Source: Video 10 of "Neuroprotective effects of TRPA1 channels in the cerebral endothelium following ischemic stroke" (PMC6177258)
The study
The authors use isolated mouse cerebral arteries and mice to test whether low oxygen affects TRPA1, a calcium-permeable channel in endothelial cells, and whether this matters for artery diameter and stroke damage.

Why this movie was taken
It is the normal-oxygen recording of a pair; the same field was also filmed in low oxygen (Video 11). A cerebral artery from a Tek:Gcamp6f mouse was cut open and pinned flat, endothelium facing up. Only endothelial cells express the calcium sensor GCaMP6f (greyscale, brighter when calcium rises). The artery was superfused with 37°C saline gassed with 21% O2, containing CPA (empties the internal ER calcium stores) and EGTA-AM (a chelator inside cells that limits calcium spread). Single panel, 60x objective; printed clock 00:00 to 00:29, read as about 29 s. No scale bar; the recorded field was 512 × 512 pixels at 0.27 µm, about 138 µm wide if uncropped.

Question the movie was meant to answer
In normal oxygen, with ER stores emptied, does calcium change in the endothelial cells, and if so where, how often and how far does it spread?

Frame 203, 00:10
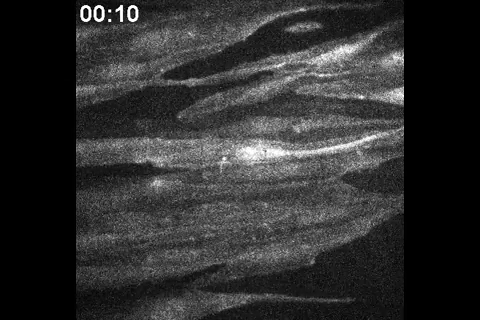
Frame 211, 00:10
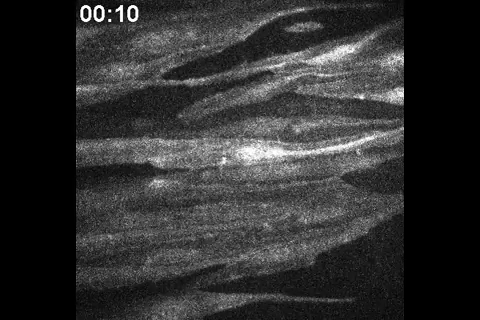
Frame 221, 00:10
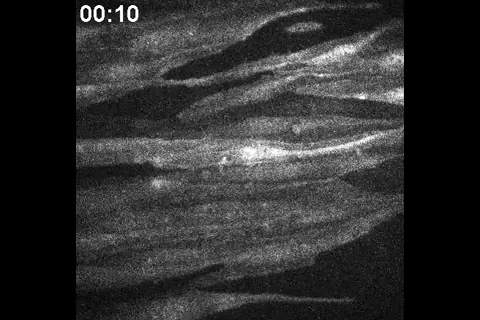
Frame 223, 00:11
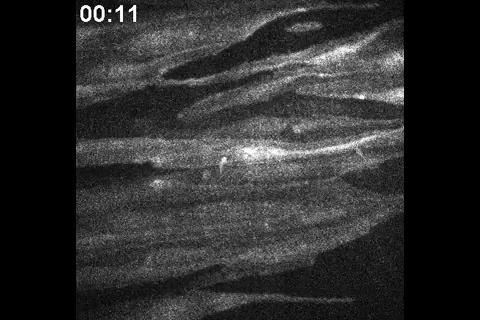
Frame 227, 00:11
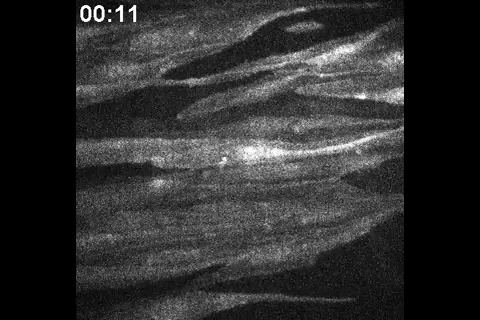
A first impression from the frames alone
A calcium site switches on once and stays raised for about 20 s. Seen in the frames: the edge is dim for about nine seconds, then a point appears, widens to several micrometres and stays near double its resting signal to the end, with only brief partial dips. Other sites last from under a second to several seconds. Established: EGTA binds calcium slowly and can be saturated locally by sustained entry, while CPA prevents ER reuptake. Inference: this may be a distinct gating mode, a store-operated site recruited by CPA, a larger channel cluster, or a local membrane leak. Partial dips suggest several channels closing in part. It matters for the study because an event counter would score this long calcium load as one event or fold it into the baseline.

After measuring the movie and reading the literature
A calcium spot that stays on, flickering
At one spot in one artery-lining cell, calcium rises about nine seconds into the film and stays raised but fluctuating until the film ends about 20 seconds later; the cause was not tested.

No test of cause was possible. No blocker, calcium-free saline or membrane dye was applied to this site, and the only test that the pixels allow, fitting discrete channel levels, was inconclusive. What follows is therefore an observation with a preferred but untested reading.

At one point on the thin edge of an endothelial cell, calcium rises about nine seconds into this normal-oxygen film and has not returned to rest when the film ends. The site is silent for about 180 frames, flickers at 185 and 191-195, and is above baseline in every decoded frame from 199 to 601, about 20 s. The signal nearly doubles, while the cell body, neighbouring edge and dark gap do not change and drift stays within 0.15 pixel. It widens from about 1.3 to 6 um along the edge. It is the only one of 21 detected sites in the film to stay on for more than 15 s.

The apparent plateau needs correcting. A quarter of the site's pixels are at the display ceiling. In unclipped pixels around it, calcium falls to 25% and 36% of its upper level and recovers within about a second. Repeated overlapping openings explain this more easily than a fixed hole, but discrete levels were not found.

Similar compact long sites appear in 2 of 5 other movies opened: one in Video 11 and one in Video 6. In all, 3 of 91 detected sites in the four CPA/EGTA movies qualify. The resemblance is incomplete: the Video 11 site burst earlier, and the Video 6 site is nearly steady. Video 5 has no site over 15 s, only bursts. Less strict runs over 10 s are common, including 15 of 40 sites in Video 1 without CPA or EGTA, mostly wider changes. Long elevation alone is therefore not a mark of entry. At the mapped position in Video 11 the spot is off, weak evidence against permanent damage because focus and brightness differ.

The paper's opened figures and supplements do not describe such a site. Its duration plots end at 0.8 s and its mean sparklet lasts about 0.4 s. It counts amplitude units and multiples, peak by peak; how it scored this site is unknown. Fig 4 and its supplement were not opened. Persistent sparklet sites are already known for voltage-gated channels in arterial muscle (review), and cooperative TRPV4 opening in endothelium. What is left as new is one example in brain-artery endothelium, channel and mechanism unknown, and a caution that event counts may not capture such a site's calcium load, which I did not measure.

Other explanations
Store-operated entry recruited by CPA (about 18%): CPA is present throughout and is a known activator of such entry (abstract seen only). Fits sustained focal entry; does not itself predict a sudden late onset. Untested.
Local membrane damage or leak at a free edge (about 12%): fits edge position and persistence. Against: falls to 25-36% with recovery, no spread through the cell, and spot/edge contrast 0.87-0.93 in Video 11 versus 1.82 when on here. That last test is weak: registration match only 0.76, the area is dimmer, focus may differ, film order is implied, and brightness there drifted slowly upward.
Store release or mitochondrial handling despite CPA (about 10%): CPA block is not verified in the film. Long runs in Video 1 without CPA show that other calcium sources can look prolonged.
Focus, movement or display artefact (under 3%): drift and neighbouring regions argue against; clipping shapes the top but not the rise.
A distinct gating mode of one channel (about 2%): nothing measured separates it from overlapping openings.

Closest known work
Nearest opened: PMC8607693 (by keyword), a review citing persistent activity of clusters of voltage-gated calcium channels recorded as sparklets in arterial smooth muscle. Same: sustained local entry at a fixed site. Differs: channel and cell type. Left as new: only one visible example in brain-artery endothelium, cause unknown.
PMC3765507 (opened): abstract on endothelial TRPV4 sparklets with cooperative opening. Differs: TRPV4, mesenteric arteries; no 20 s site described.
PMC3974850 (by keyword): L-type sparklets in bladder muscle; lists Navedo 2007, whose title says CaV1.3 produces persistent sparklets.
PMC8151290 (by keyword): TRPA1 review by the field; passages found mention sparklets but no persistent mode.
PMC4360655 (search result only): coupled CaV1.2 clusters. PMC7985063 (search result only): CPA as activator of store-operated entry in mesenteric endothelium.
Navedo 2005/2007, Amberg 2007, Sullivan 2015 and Sonkusare 2012/2014 were not opened, so absence from print is not established.

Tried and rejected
Drift, focus, repeated frames and field-wide brightening: rejected. Flat plateau: rejected, partly clipping. Quantal levels: inconclusive.
Automated dwell-time comparison: it uses 0.3 s bins and a 40% threshold, so its run lengths are longer than, and not comparable with, the paper's event durations (median longest run 4.4 s here, 2.45 s Video 11, 8.6 s Video 5, 5.7 s Video 6, 6.1 s Video 1, 1.2 s Video 9). It also picks up slow whole-cell changes (Video 5 x389 y138). Runs over 10 s: 2 of 21 here, 1 of 34, 7 of 20, 3 of 16, 15 of 40 and 0 of 7 in the same order. These go against treating long elevation as rare by itself; what is rare is a compact one over 15 s. Video 9 is a weak control: another artery, and its caption and the text disagree about whether CPA and EGTA were present.
Frame 401 looked almost like rest by eye; the trace shows a partial fall.

